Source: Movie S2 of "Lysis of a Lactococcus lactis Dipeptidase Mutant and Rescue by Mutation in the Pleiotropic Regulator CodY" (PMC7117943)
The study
The authors work with Lactococcus lactis MG1363, a Gram-positive dairy bacterium, and a mutant lacking the intracellular dipeptidase gene pepV. They test how PepV affects growth, cell shape and cell wall synthesis when the medium contains a high concentration of glycine, which can weaken the cell wall.

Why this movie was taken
It is one of three time-lapse movies comparing the wild type, the pepV deletion mutant and a strain obtained from that mutant by repeated culture in glycine medium. From the file order and the frames, this one should be the pepV deletion mutant; the files themselves do not name the strain. Cells lie on a thin slab of SMGG agar (M17 with glucose, 0.5 M sucrose as osmotic stabiliser and 1.5% glycine) at 30°C. Single panel, phase contrast, 100x objective, no fluorescent marker. Images were taken every 10 min, for up to 11 days; the exact span of this file and the playback interval are not stated. No clock or scale bar is visible in the first and last frames.

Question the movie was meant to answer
What happens over time to the number, growth, division and appearance of these cells on glycine-containing agar?

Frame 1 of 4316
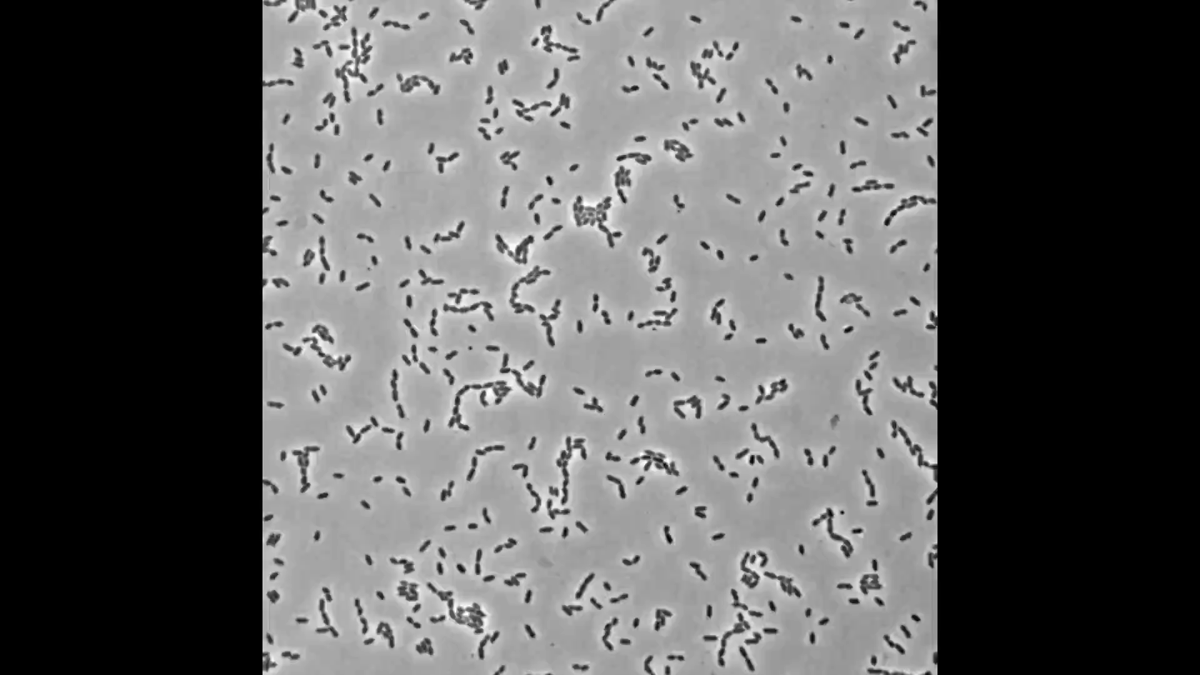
These are *Lactococcus lactis* cells, ovococci that grow by inserting new peptidoglycan near midcell, then build a septum there and split into two daughters. Daughters that stay joined form pairs and chains. The crosslinked wall holds the cell's shape against turgor. Its stem peptides normally carry L-alanine at the first position and D-alanine at the end. In other bacteria, excess glycine takes alanine's place in the precursors, and the transpeptidases crosslink these poorly. PepV cuts dipeptides inside the cell, so a mutant lacking it (probably the strain here) may have less free alanine to compete with glycine, though that link is my inference. The 0.5 M sucrose reduces the osmotic load on a weakened wall, so damaged cells may survive or swell rather than burst at once. The movie tests whether these cells can still grow, divide and stay intact.

For now the population looks intact. Nearly all cells are evenly phase-dark, which indicates dense, retained cytoplasm, and they keep a short ovoid shape without obvious ballooning. Many are constricted pairs, and others lie in short chains or small clusters, so division took place before imaging. One still frame cannot show whether they are growing now. The open agar between them leaves room for microcolonies.

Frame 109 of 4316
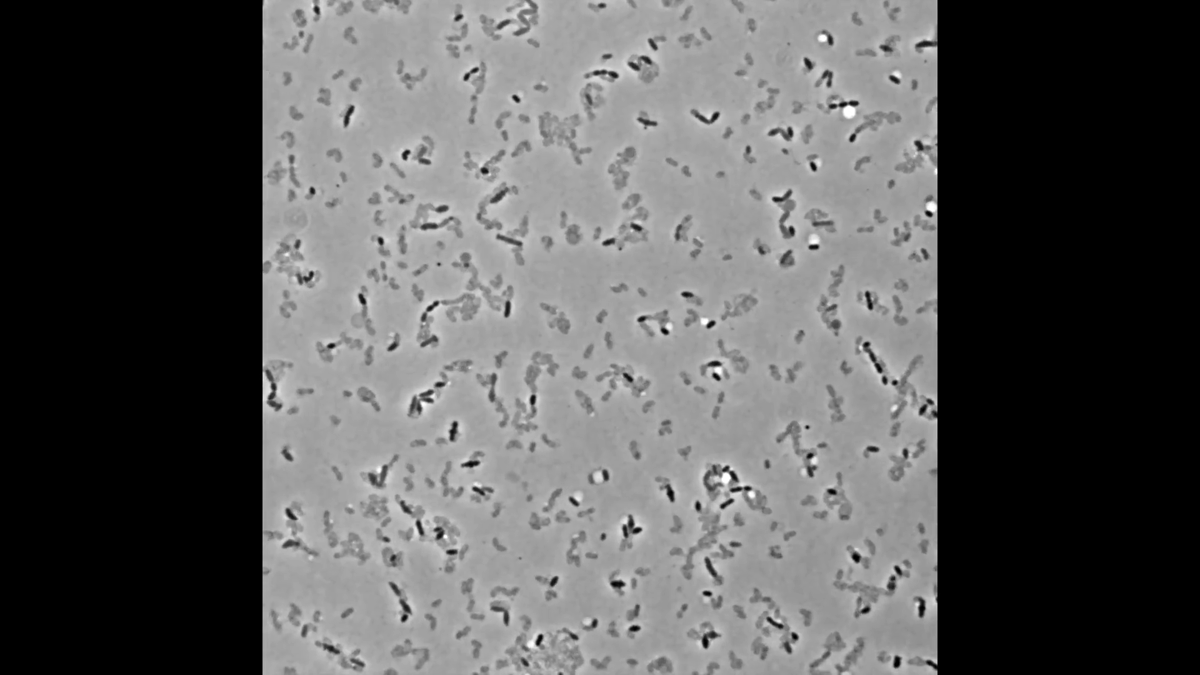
The population is now lysing. The cells first grew a little: early in the interval they lengthened, and many pairs hinged at the septum into V shapes, so wall synthesis and daughter separation were still running. Expansion then stalled without forming sizeable microcolonies, and cell after cell faded from phase-dark to pale. By now most are ghosts, which indicates that dense cytoplasm has leaked out.

Many ghosts keep a recognisable ovoid or paired outline, so the wall probably failed locally rather than dissolving. Lysis after growth fits new, poorly crosslinked peptidoglycan giving way, perhaps with help from autolysins such as AcmA, which L. lactis uses to separate daughters. Sucrose evidently does not save most cells. The movie cannot exclude other causes, such as prophage induction.

Dark cells persist beside pale neighbours in the same chains, so susceptibility differs between close relatives. Phase-bright round bodies beside some cells could be fluid-filled blebs or vesicles, but their nature is unclear.

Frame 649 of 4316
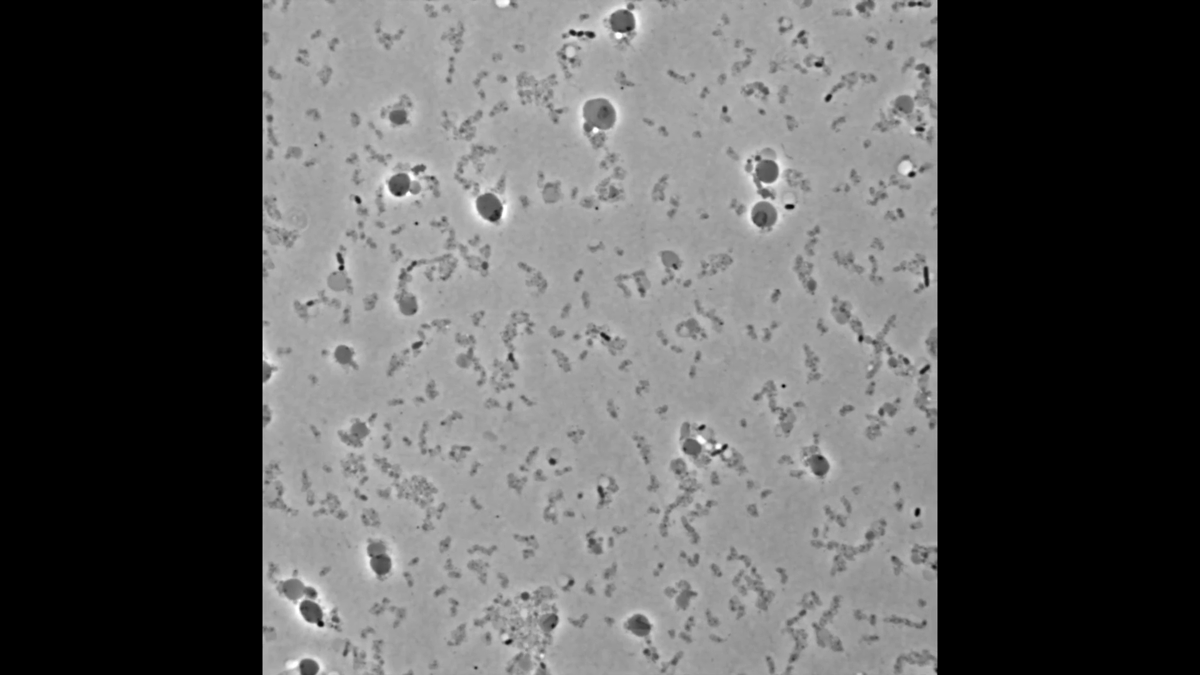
A minority of survivors are now escaping their rod-like walls and swelling into large spheres, while most other cells finish lysing. In one chain, a dark cell bulges partway along its length, becomes a pale rounded body, then darkens and keeps enlarging. That order suggests the wall gave way locally and the membrane-bound cell pushed through, with sucrose preventing it from bursting. Simple water uptake should dilute the cytoplasm and make it paler, so getting darker while enlarging points to net synthesis, although a thicker sphere would also look darker.

The spheres therefore resemble growing spheroplasts or L-form-like cells, but phase contrast cannot show whether any wall remains. None visibly divides; neighbouring spheres can arise from separate cells of a chain. Growth seems to have become uncoupled from septation.

At least one phase-bright body turns pale and then dark, so some of these bodies may be early stages of spheres rather than inert blebs. The ghosts become granular, consistent with continuing breakdown, and a few dark ovoids persist without obvious growth.

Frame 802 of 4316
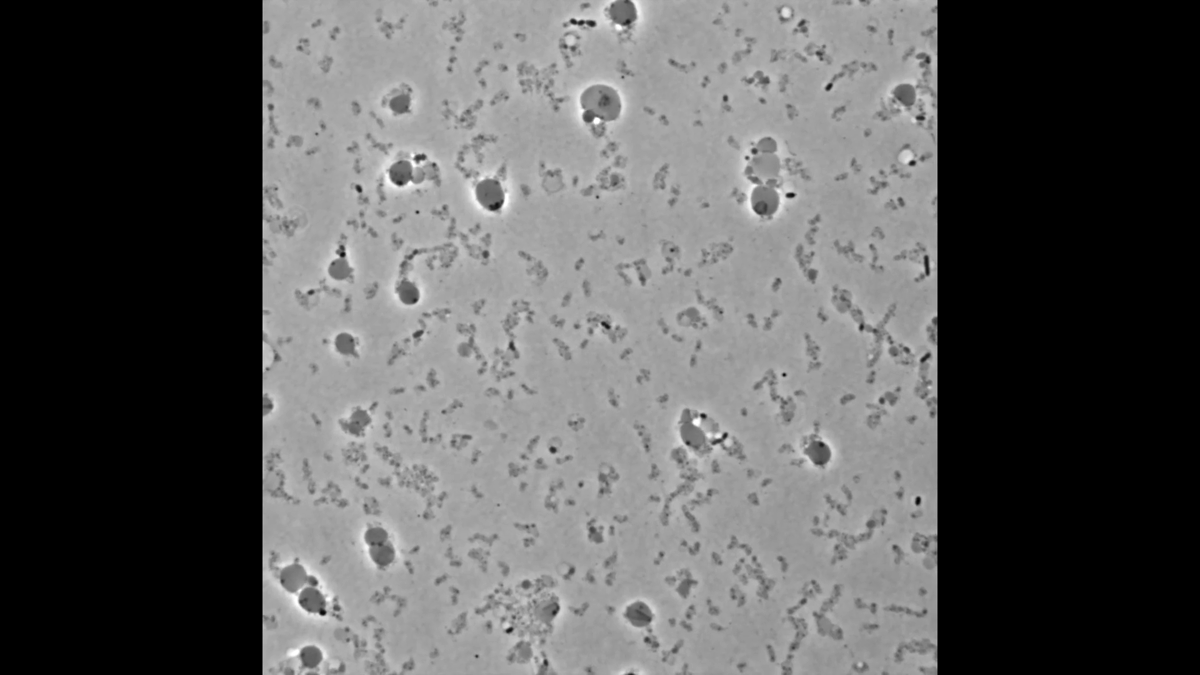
The spheres are now diverging in fate: some keep growing, while others become leaky or collapse. The largest sphere and the small one budded against it both widen. A pale sphere at the end of a dark chain and another at the tip of a ghost chain darken, again the pale-then-dense order, which fits a cell refilling with cytoplasm after escape.

Elsewhere, the upper sphere of a stacked pair expands while turning pale, and one in a cluster of bright bodies stretches into a paler oval. Their contents are probably being diluted by water entry or leaking out, though flattening under the agar would also lower contrast. One isolated sphere fades to a ghost, and another becomes a thin, irregular remnant, so sucrose does not protect these cells indefinitely.

Several spheres hold dark patches inside or at the rim, possibly condensed cytoplasm or trapped cell remnants. No sphere clearly divides, so growth so far adds volume rather than cell number. The lysed ovococci remain inert.

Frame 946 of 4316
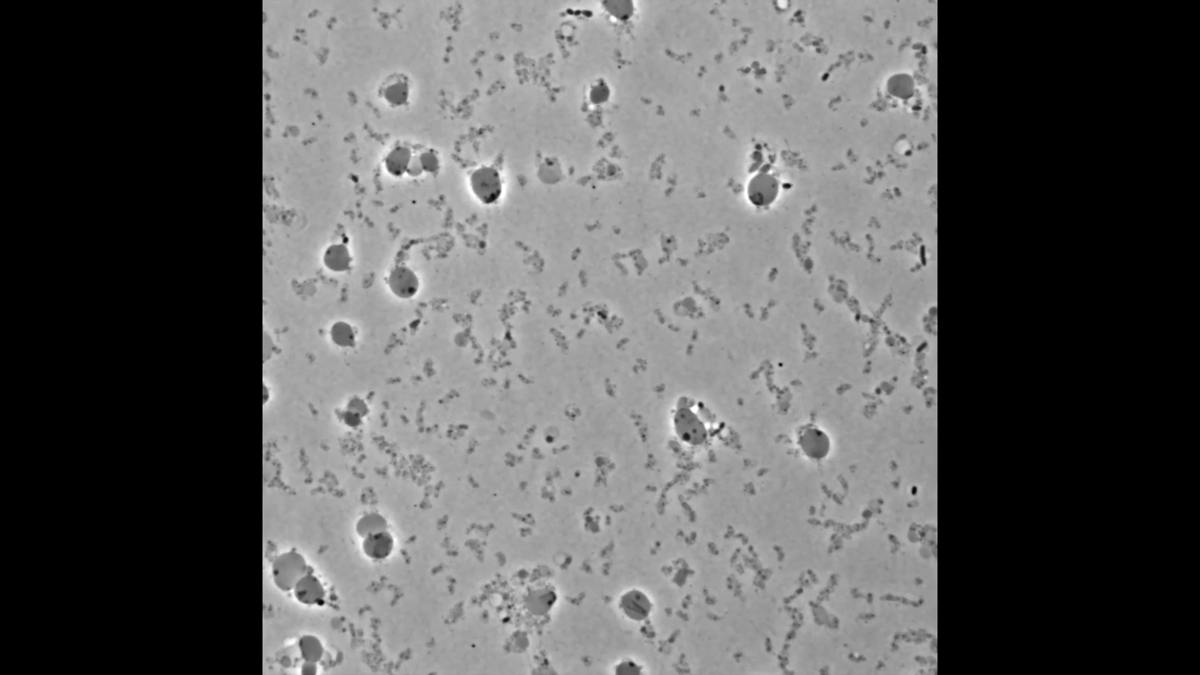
The spheres keep growing slowly, but rupture now claims the biggest. The largest one disappears abruptly, leaving a faint outline, while the small dark sphere budded against it survives and grows modestly, so the two were separate membrane compartments. The diluted upper sphere of the stacked pair also vanishes soon afterwards, while its partner persists. Membrane tension rises with radius at a given pressure, so a sphere with little or no wall probably becomes more fragile as it expands, even in sucrose.

Elsewhere, the sphere at the ghost-chain tip widens, and a pale body in the three-sphere cluster enlarges and darkens. The oval among the bright bodies also regains density, so paling is not always terminal. One thin remnant that looked collapsed gradually rounds and darkens, so it may have resealed or still held a living compartment.

Dark foci become more prominent in several spheres; condensed cytoplasm or internal membranes are possible. Still no sphere visibly divides.

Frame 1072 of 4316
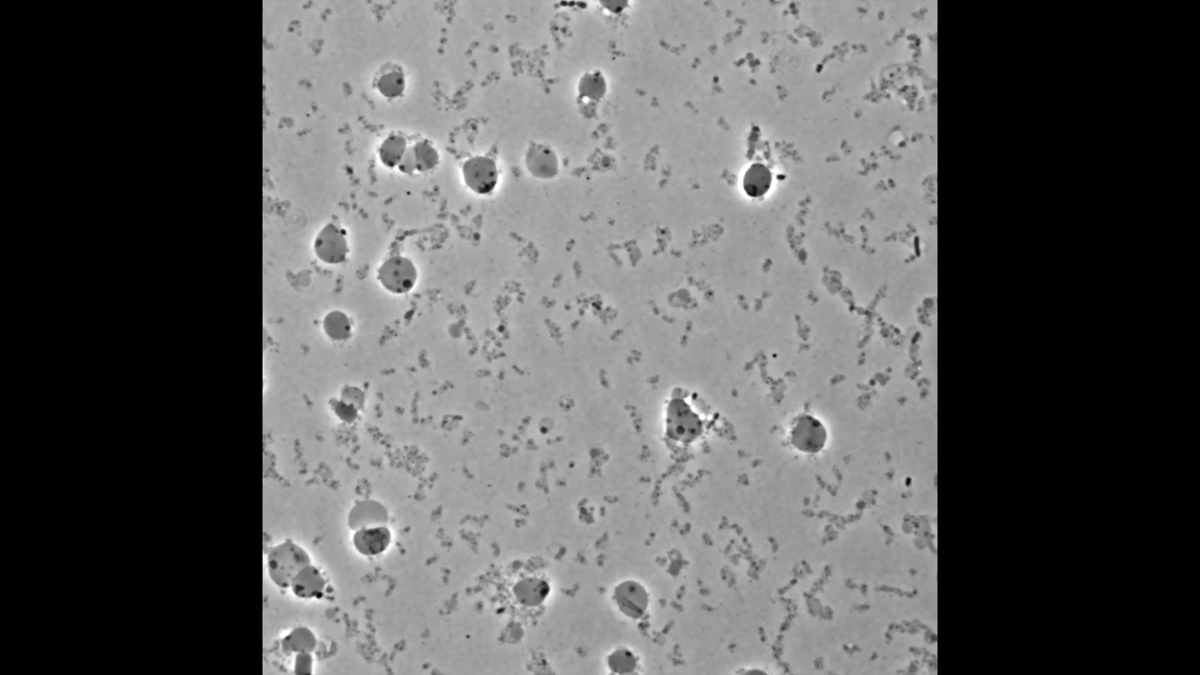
The surviving spheres are still gaining volume, but each follows its own course, and size alone does not predict which fails. The sphere at the ghost-chain tip and several isolated ones widen. One extends into a teardrop and then fills out, as if still partly held by old wall or debris. In the three-sphere cluster, the paler middle body is squeezed into a wedge as the outer two enlarge.

A pale sphere first darkens, then abruptly expands and pales without disappearing. Sudden water entry after a local loss of restraint is one explanation, and flattening is another. Another sphere spreads and pales, briefly condenses, then collapses to a faint outline although larger spheres survive, so my earlier emphasis on radius needs tempering: local weak points or leakage probably matter too. One sphere beside a ghost chain shrinks while darkening, suggesting water loss rather than growth.

Dark foci multiply in several spheres. They may be dense cytoplasm or internal compartments, but none emerges as a daughter, and no sphere clearly divides.

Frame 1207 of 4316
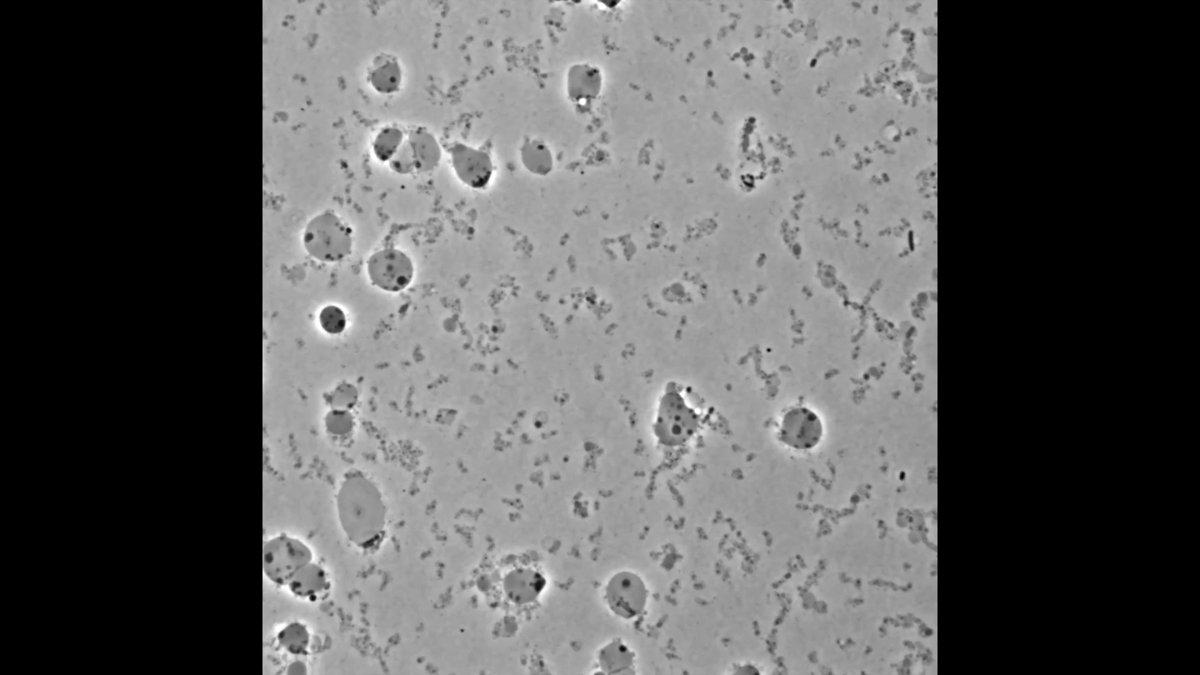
The enlarged cells keep gaining volume, but their compartments are unstable and can be rapidly reorganised. In the stacked pair, the upper body turns phase-bright while the lower one pales around a dark clump. A single uniform oval then replaces both, with dark material left at one end. The shared membrane probably broke and the contents mixed, since the oval fills roughly their joint footprint at an intermediate density. Rupture of one body and expansion of its partner is the alternative. Either way, compartment number falls rather than rises.

Paling can also reverse quickly. One lone sphere fades most of the way to the density of the agar, then within about 16 movie frames (roughly an hour) is denser than before, with its outline and dark foci intact. That is too fast for new synthesis, so water probably entered and left again.

The dense sphere at the end of a short ghost chain stays compact and dark, then abruptly disappears, leaving a small remnant. Lysis therefore needs neither large size nor prior dilution, which supports local envelope failure. Another isolated sphere shrinks and darkens, probably by losing water, while the former teardrop widens and rounds. Below, an irregular dark body rounds up and pales beside its existing neighbour; this looks like release from constraint, not division. No sphere clearly divides.

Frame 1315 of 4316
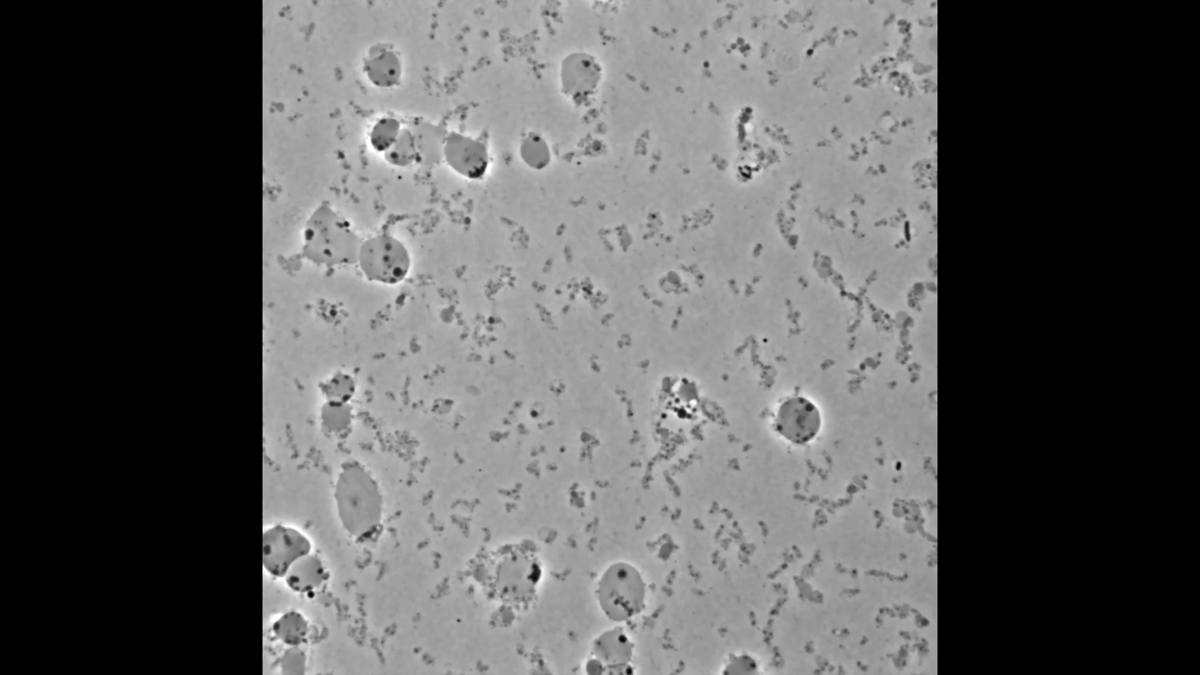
The swollen cells are now failing in different ways: some lyse, while others spread and lose density. The isolated sphere that had shrunk and darkened abruptly breaks into granules, so its condensation preceded death. The irregular, focus-rich cell beside a ghost chain also collapses, but dark granules remain after its pale cytoplasm has gone. At least some foci are therefore discrete, persistent bodies, probably aggregates or enclosed compartments, which weakens my dense-cytoplasm reading.

The former teardrop cell becomes angular, then suddenly spreads until it meets its neighbour, the sphere at the long ghost-chain tip. The pale end of the three-body cluster likewise extends to the large dense cell beside it, forming a row of four. Angular edges suggest slack envelopes pinned by agar or debris. Contact does not bring fusion: the boundaries and differences in density persist.

The survivor of the burst largest sphere, now grown, loses its adjoining phase-bright body as it expands and pales, perhaps by merging with it, although rupture is possible. Several neighbours still enlarge modestly, but none clearly divides.

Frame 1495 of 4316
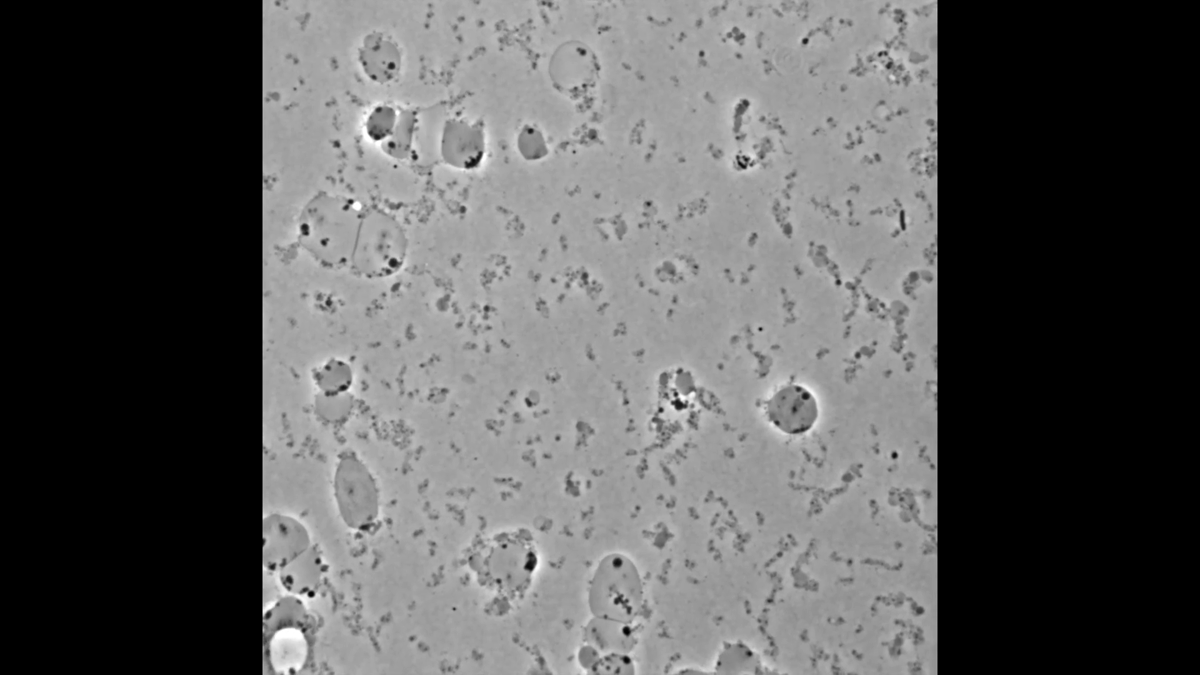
The swollen cells are losing density and pressing together rather than multiplying. In the left-hand pair, the focus-rich sphere, which formed at the long ghost-chain tip, pales and widens against its already diluted neighbour. At the left edge, a dense cell also pales fairly abruptly, and its curved boundary with its partner straightens. A nearly flat interface suggests that pressures on its two sides have become similar, as between touching bubbles. These partitions look like septa, but they separate cells that already existed, so they are not evidence of division. Their persistence also argues against fusion.

Inside the ring of debris, the central body turns phase-bright, then pale, dark and pale again, while its large dark focus remains. Another body near the lower left suddenly becomes bright. Phase brightness therefore looks like a reversible state, probably reflecting changing water content or thickness, rather than simply an early stage of sphere formation as I suggested.

The survivor of the burst largest sphere fades further, yet one isolated dense sphere stays intact, so the decline remains uneven.

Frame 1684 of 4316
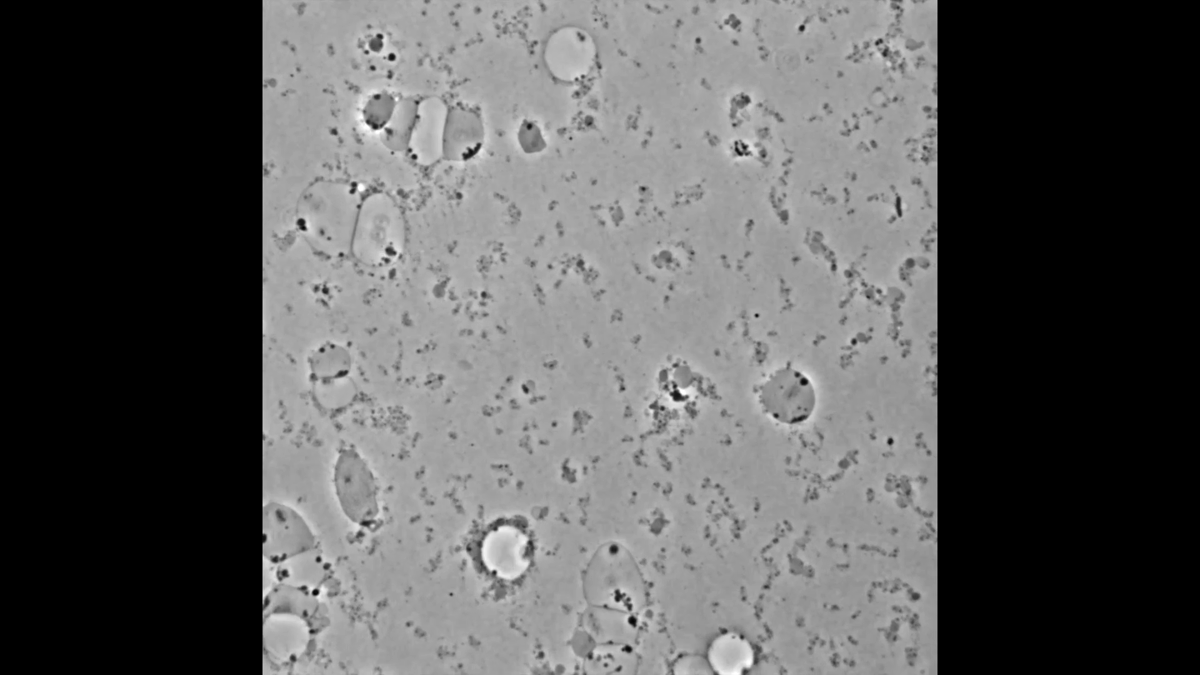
The surviving swollen cells keep diluting, and several now look brighter than the agar. The survivor of the burst largest sphere, the squeezed body in the row of four and the right-hand cell of the left pair drift from grey through pale to brighter than background, while the body in the debris ring and one at the bottom edge turn strongly bright. Because most pass through near-invisibility, their contents have probably become optically less dense than the sucrose-rich agar. That would need a membrane still excluding sucrose, so I should not have treated paling mainly as approaching lysis. A vacuole-like compartment filling the cell is another possibility; in enlarging Enterococcus faecalis protoplasts, large vacuoles grow as the plasma membrane expands [PMC7264237].

Pressure also shifts: in the left pair, the flat boundary now bows into the left cell as its neighbour rounds. The isolated upper-left sphere takes the other route, paling and then breaking up, leaving its dark foci behind. Even the isolated dense sphere begins to pale. No cell visibly divides.

